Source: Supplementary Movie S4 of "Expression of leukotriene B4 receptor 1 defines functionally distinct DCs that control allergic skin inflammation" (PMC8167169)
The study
The authors grow dendritic cells from mouse bone marrow with GM-CSF, sort them with an anti-BLT1 antibody into cells with high BLT1 (BLT1-hi) and cells with little or no BLT1 (BLT1-lo), and compare how the two groups behave, including how they move in gradients of attractants.

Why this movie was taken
It is one of a pair of chemotaxis tests with CCL21, a chemokine expressed in lymph nodes. This one should show BLT1-lo cells; the file has no descriptive caption, so the cell type is inferred from the order in which the text cites the movies. Cells were placed in the bottom chamber of a TaxiScan optical device and CCL21 (250 ng/ml) was added to the head chamber to form a gradient. Single panel, phase-contrast images, no fluorescent marker. One frame per minute for 30 min. No scale bar or clock is printed.

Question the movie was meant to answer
Do these cells move in a CCL21 gradient and, if so, how fast, how straight and in which direction?

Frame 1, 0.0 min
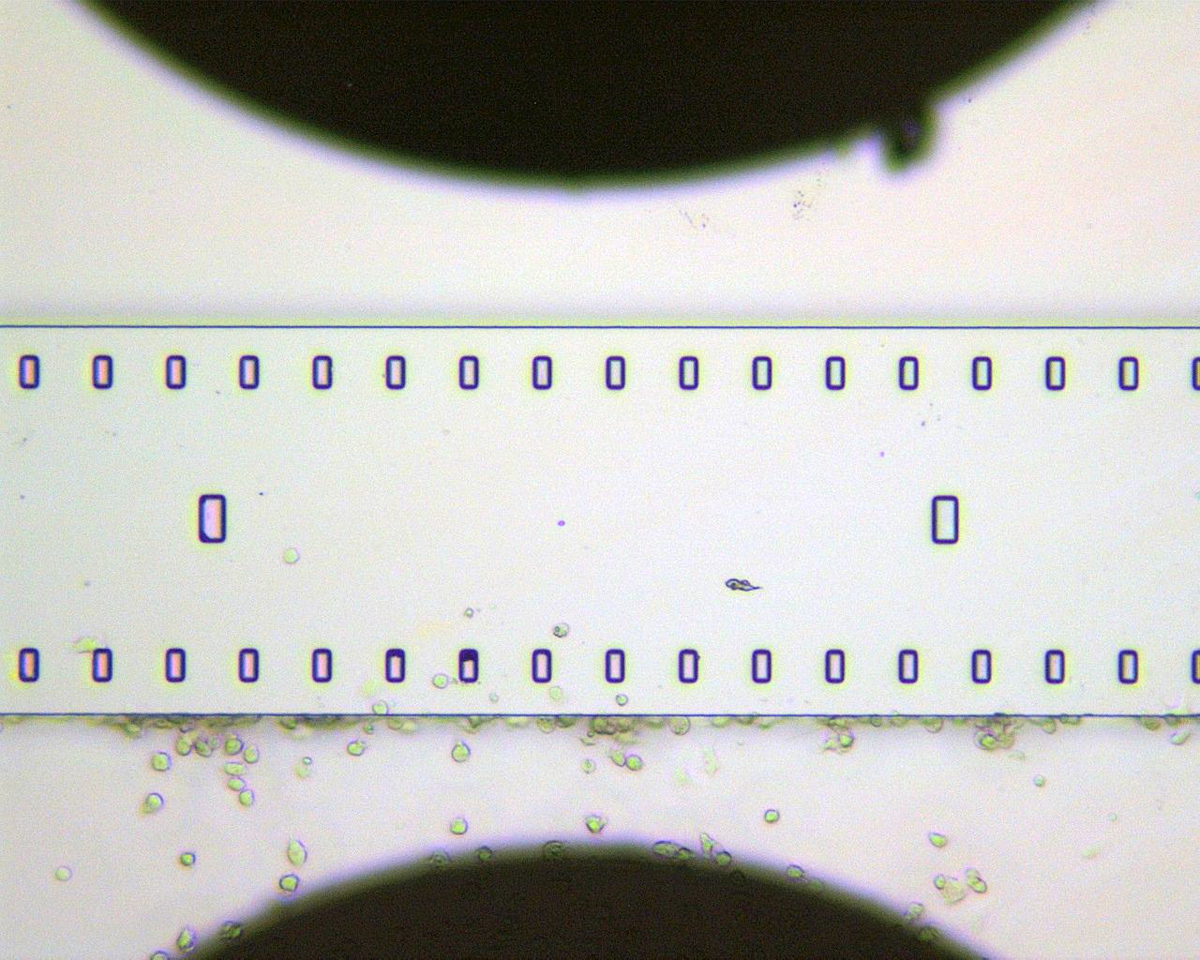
These are dendritic cells grown from mouse bone marrow, probably the BLT1-lo population, waiting at the low end of a CCL21 gradient. In tissue, maturing dendritic cells raise the receptor CCR7 and follow CCL21 into lymphatic vessels and lymph nodes, where they present antigen to T cells. CCR7 signals through Gi proteins; a cell that senses more ligand on one side can bias actin assembly there, while myosin contraction pulls in the rear. In the TaxiScan, cells must squeeze from their loading chamber into a thin, pillared terrace, with CCL21 diffusing toward them from the opposite chamber. The test is whether these cells polarise, enter and keep heading toward the source, which depends on functional CCR7 and a motile cytoskeleton.

At the start, most cells are still in the loading chamber, many crowded along the terrace edge, and those clear enough to judge are mostly round, without an obvious leading edge or tail. A handful already lie inside, mainly near the entrance, with one rounded cell almost halfway across. They were probably carried in during loading, though earlier migration cannot be excluded. The far side is essentially cell-free, so later arrivals there can be traced. A single frame cannot show whether the cells have begun responding, nor how steep the gradient is.

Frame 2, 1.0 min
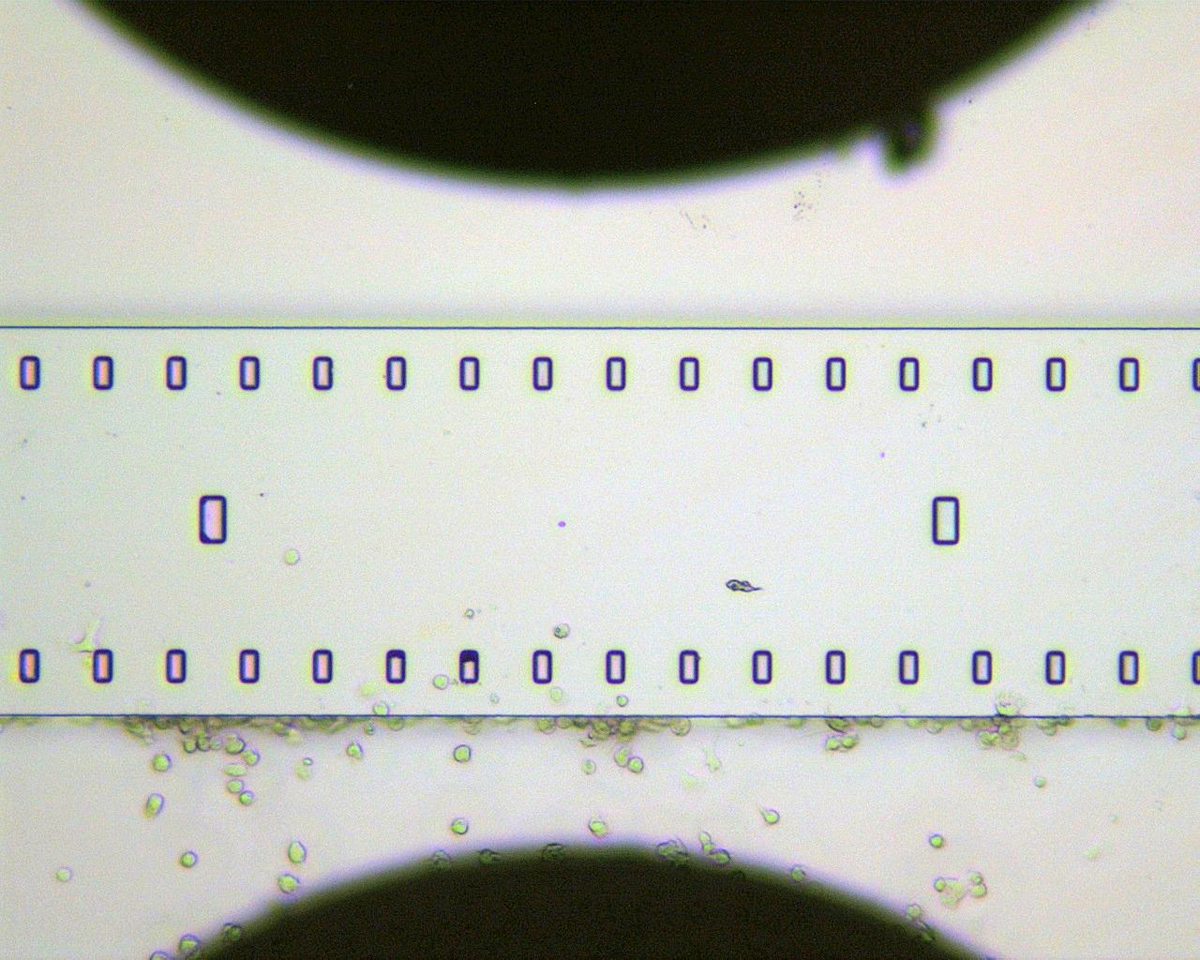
A few cells are now remodelling their edges, while most have yet to travel. Just inside the entrance, near one end of the pillar row, a flattened, low-contrast cell has pushed out thin, branched protrusions, the longest pointing toward the CCL21 side. At a crowded spot near the opposite end, one or two cells now bulge past the terrace edge into the gap, where none showed a minute ago. Both changes fit actin-driven protrusion under confinement, possibly biased by CCR7 signalling. Two examples over one minute cannot separate gradient sensing from the restless probing dendritic cells show without chemokine, and crowding could also help push cells in.

The round cells already on the terrace, including the one nearly halfway across, have not moved. That argues against flow carrying cells forward and fits passive placement during loading, though they may be non-responsive or still unpolarised. Some cells in the loading chamber change outline with little displacement.

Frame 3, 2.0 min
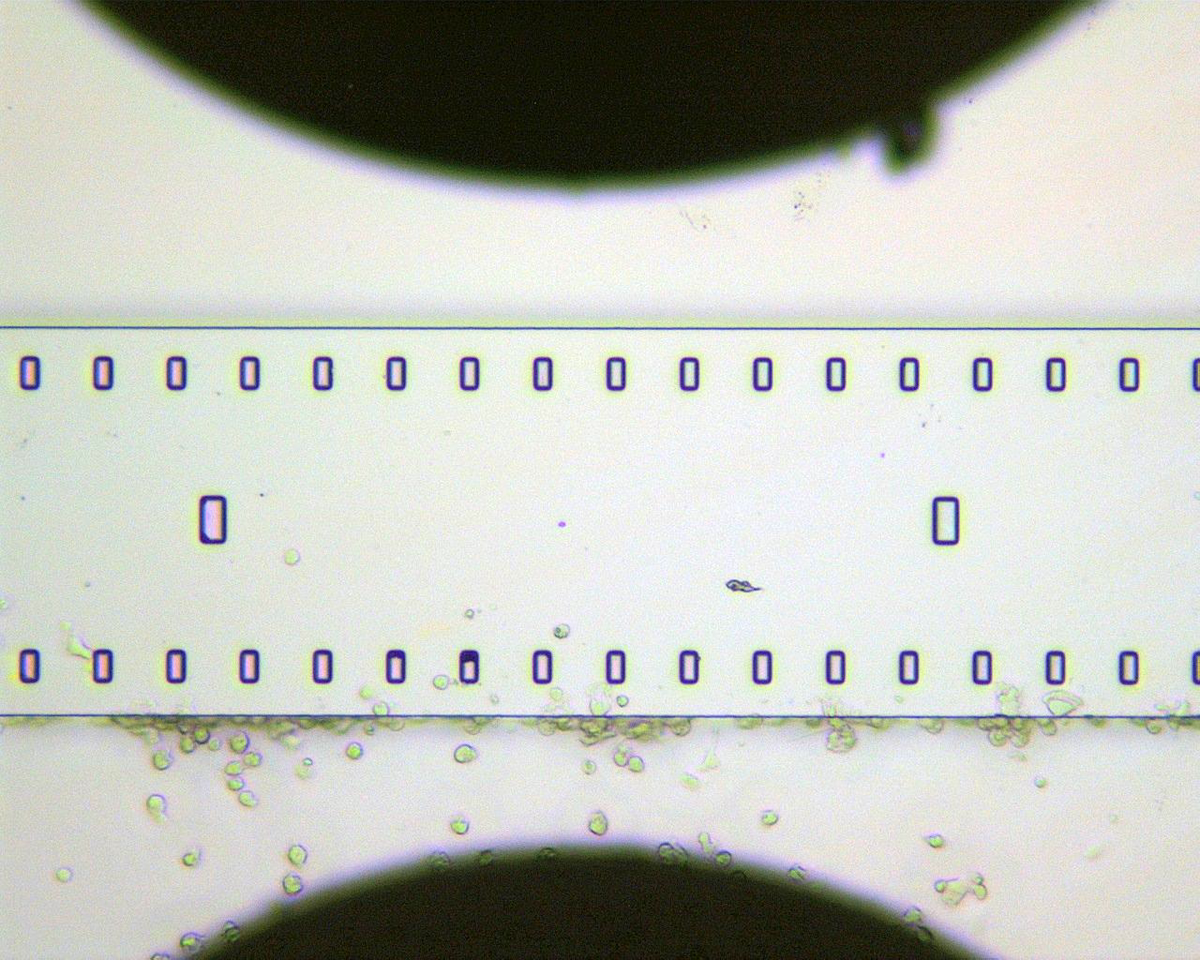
Dendritic cells are now pushing into the terrace at several separate places, so entry has spread beyond the single site seen a minute ago. The crowded bulge there reaches farther into the gap, and beside it a broad, flattened cell has newly spread past the edge. Near the middle of the edge, more pale cell bodies protrude inward, and another cluster sends out fine processes. Actin-driven extension under confinement probably flattens these cells. Near-simultaneous entry at separated sites fits a shared cue such as CCL21 acting through CCR7, but cells at the edge have open space mainly on that side, so geometry and crowding could give the same bias.

The branched cell already inside has withdrawn its longest forward process and become more elongated, with a protrusion angled sideways as well as forward. It has made no clear net advance, which looks more like probing than settled polarity. The round cells on the terrace remain still, again arguing against flow.

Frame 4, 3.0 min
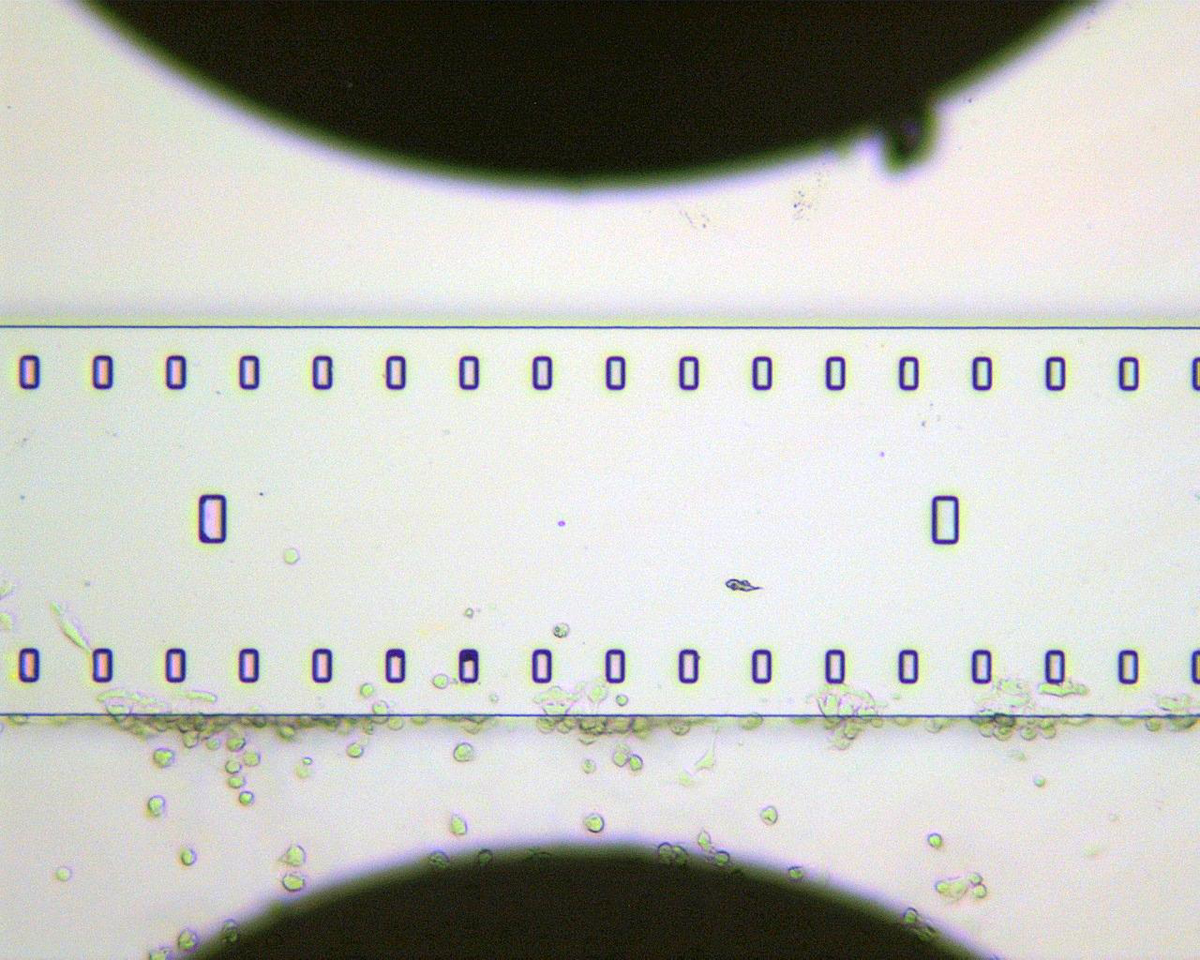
Entry has become a broad front: dendritic cells are now spreading into the terrace from nearly every crowded stretch of the edge. Flattened, ruffled cells have newly appeared at the stretch nearest the branched cell, and the cluster that showed only fine processes a minute ago has opened into a fan of thin cell bodies reaching almost to the first pillars. Such broad, veil-like sheets probably reflect Arp2/3-driven actin branching in a confined space.

The branched cell has become a slim spindle, its long axis tilted toward the CCL21 side. Its body has moved a few per cent of the terrace width away from the pillar it lay beside, while a thin tail stays attached there. This first net advance suggests its probing is giving way to front–rear polarity, with the rear not yet released. In the loading chamber, a cell away from the crowd extends a long process toward the terrace, which neighbours cannot easily explain by pushing, though one cell is weak evidence for CCR7 guidance. Round cells inside remain still, so responsiveness is uneven.

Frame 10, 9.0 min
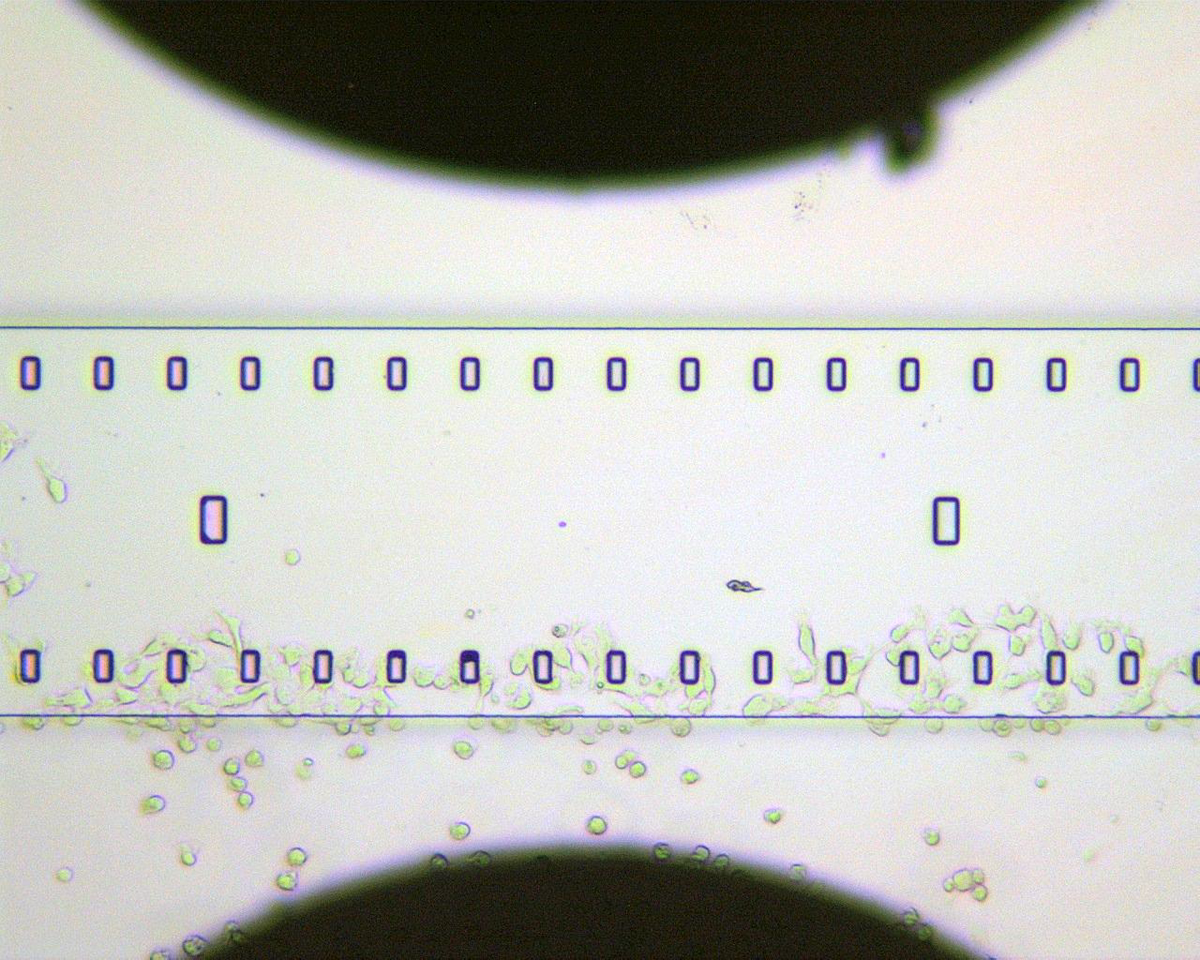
The dendritic cells have turned from edge spreading to net migration into the terrace. The dense pile along the edge has thinned as its cells moved in, and several groups now extend past the first pillars. Many have reshaped from broad sheets into tapered bodies, some with pointed processes toward the CCL21 side, which fits front actin protrusion coupled to rear contraction.

The spindle, or a cell continuing its path, has advanced about a third of the terrace's width and is past the middle pillars. With open space around it, its steady progress is better evidence for CCR7-guided movement than the crowded front, where dispersal from high density could also give forward drift. Without a no-gradient control, persistent random migration remains possible.

Responsiveness is still uneven: isolated round cells in both the loading chamber and terrace have barely moved. The loading-chamber cell with the long process no longer shows it, weakening that hint of guidance.

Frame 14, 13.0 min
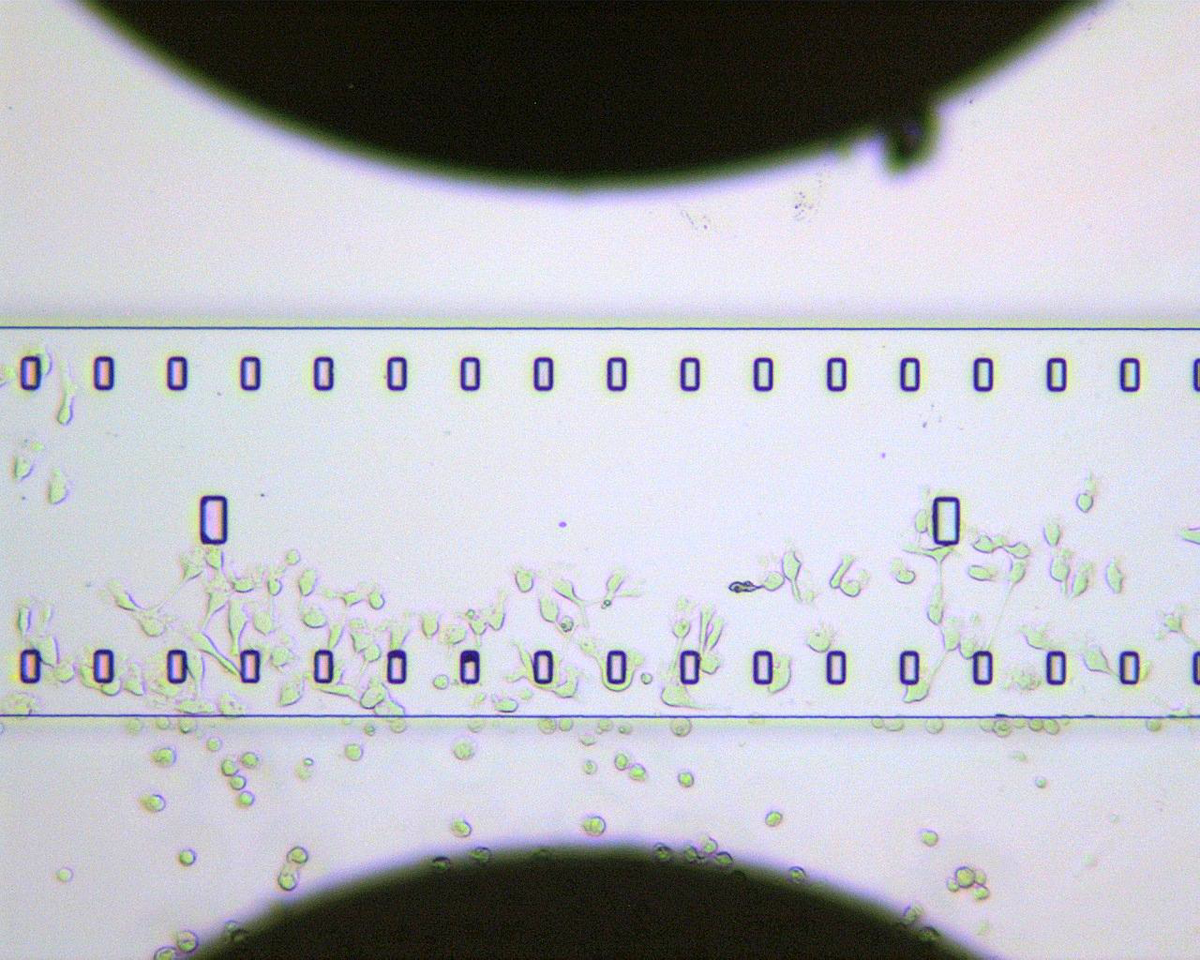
The dendritic cells now behave as individually polarised migrants, with much of the front loosened into separate cells that keep heading toward CCL21. In four minutes the leading group has advanced by about a fifth of the terrace, to the middle pillar; one cell is pulling ahead of it, and the earlier leaders have reached the far pillar row with others following. Progress continues as spacing opens up, so crowding alone explains it poorly; CCR7 guidance looks more likely, although persistent outward dispersal is not excluded without a control.

Many cells carry a ruffled, spiky front facing the source and a rounded body behind it, fitting forward actin assembly. A few stay joined by long, thin strands to cells or contact points behind, probably rear adhesions or cell contacts slow to release, while myosin pulls the body forward.

The entry edge is emptying unevenly: cells have cleared about half of the leading group's side, while the originally densest side is still nearly full, so departure probably depends on how deep the pile was. Round cells just outside and deeper in the loading chamber stay put, suggesting an unresponsive, poorly motile or unpolarised fraction.

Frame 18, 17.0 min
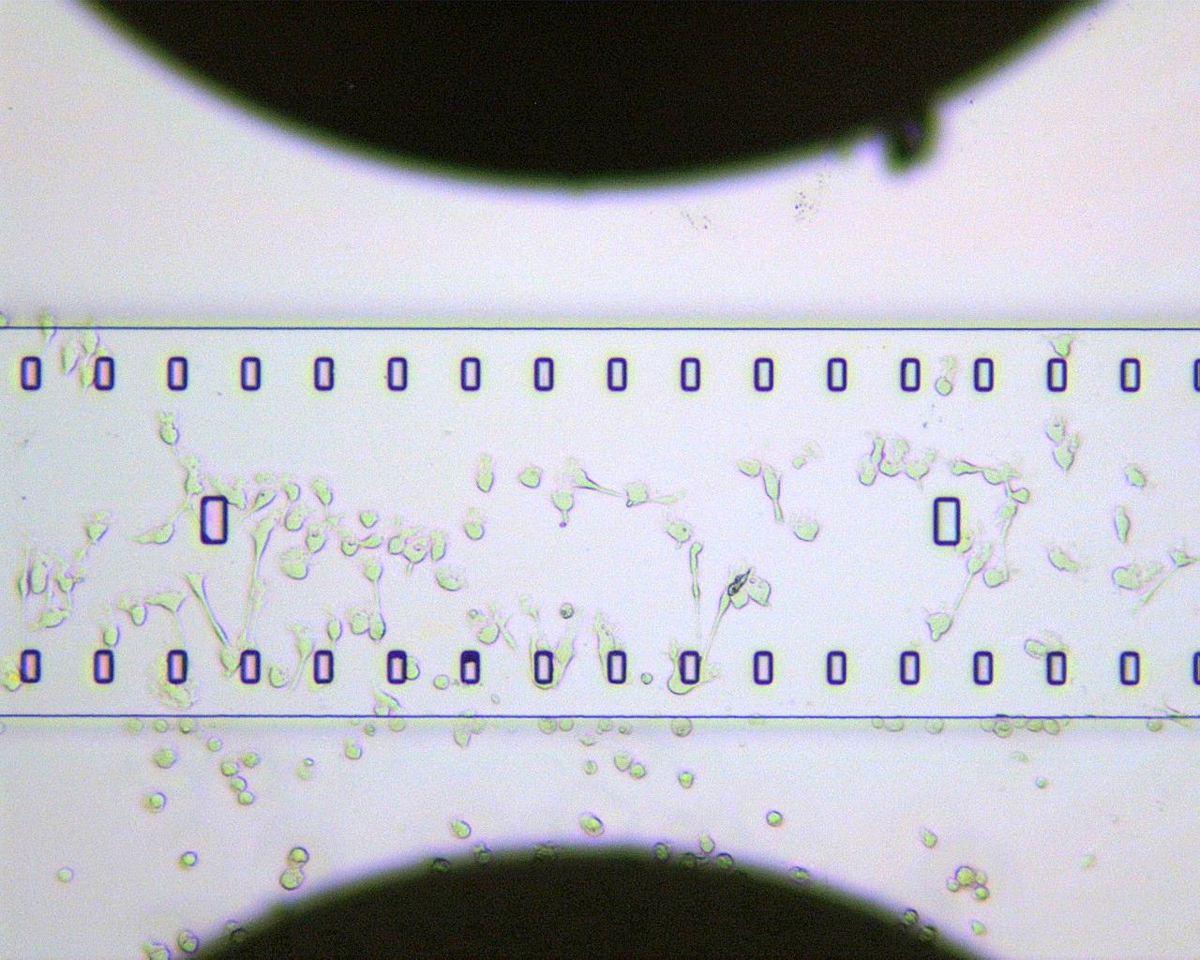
The migrating dendritic cells are now crossing the open terrace as persistent, nearly straight runs, and the first have reached the exit edge nearest CCL21. An isolated leader covered over a third of the terrace in four minutes at a fairly steady pace. Another went from the middle pillar to the far row, its ruffled front facing the source and its rounded body behind. The main group also advanced by roughly a quarter. Lone leaders keeping pace with or outrunning the crowd weakens dispersal as the driver and favours CCR7-biased actin assembly at the front, though receptor activity is not shown.

Rear release is the uneven step. One long tail let go near the entrance pillars and shortened toward its body, probably through myosin contraction, while other cells remain stretched from entrance-side anchors. Another strand links two cell bodies that both moved forward, so at least one tether looks like a cell–cell contact.

Round cells outside the terrace have barely moved, consistent with a persistently non-migrating fraction.

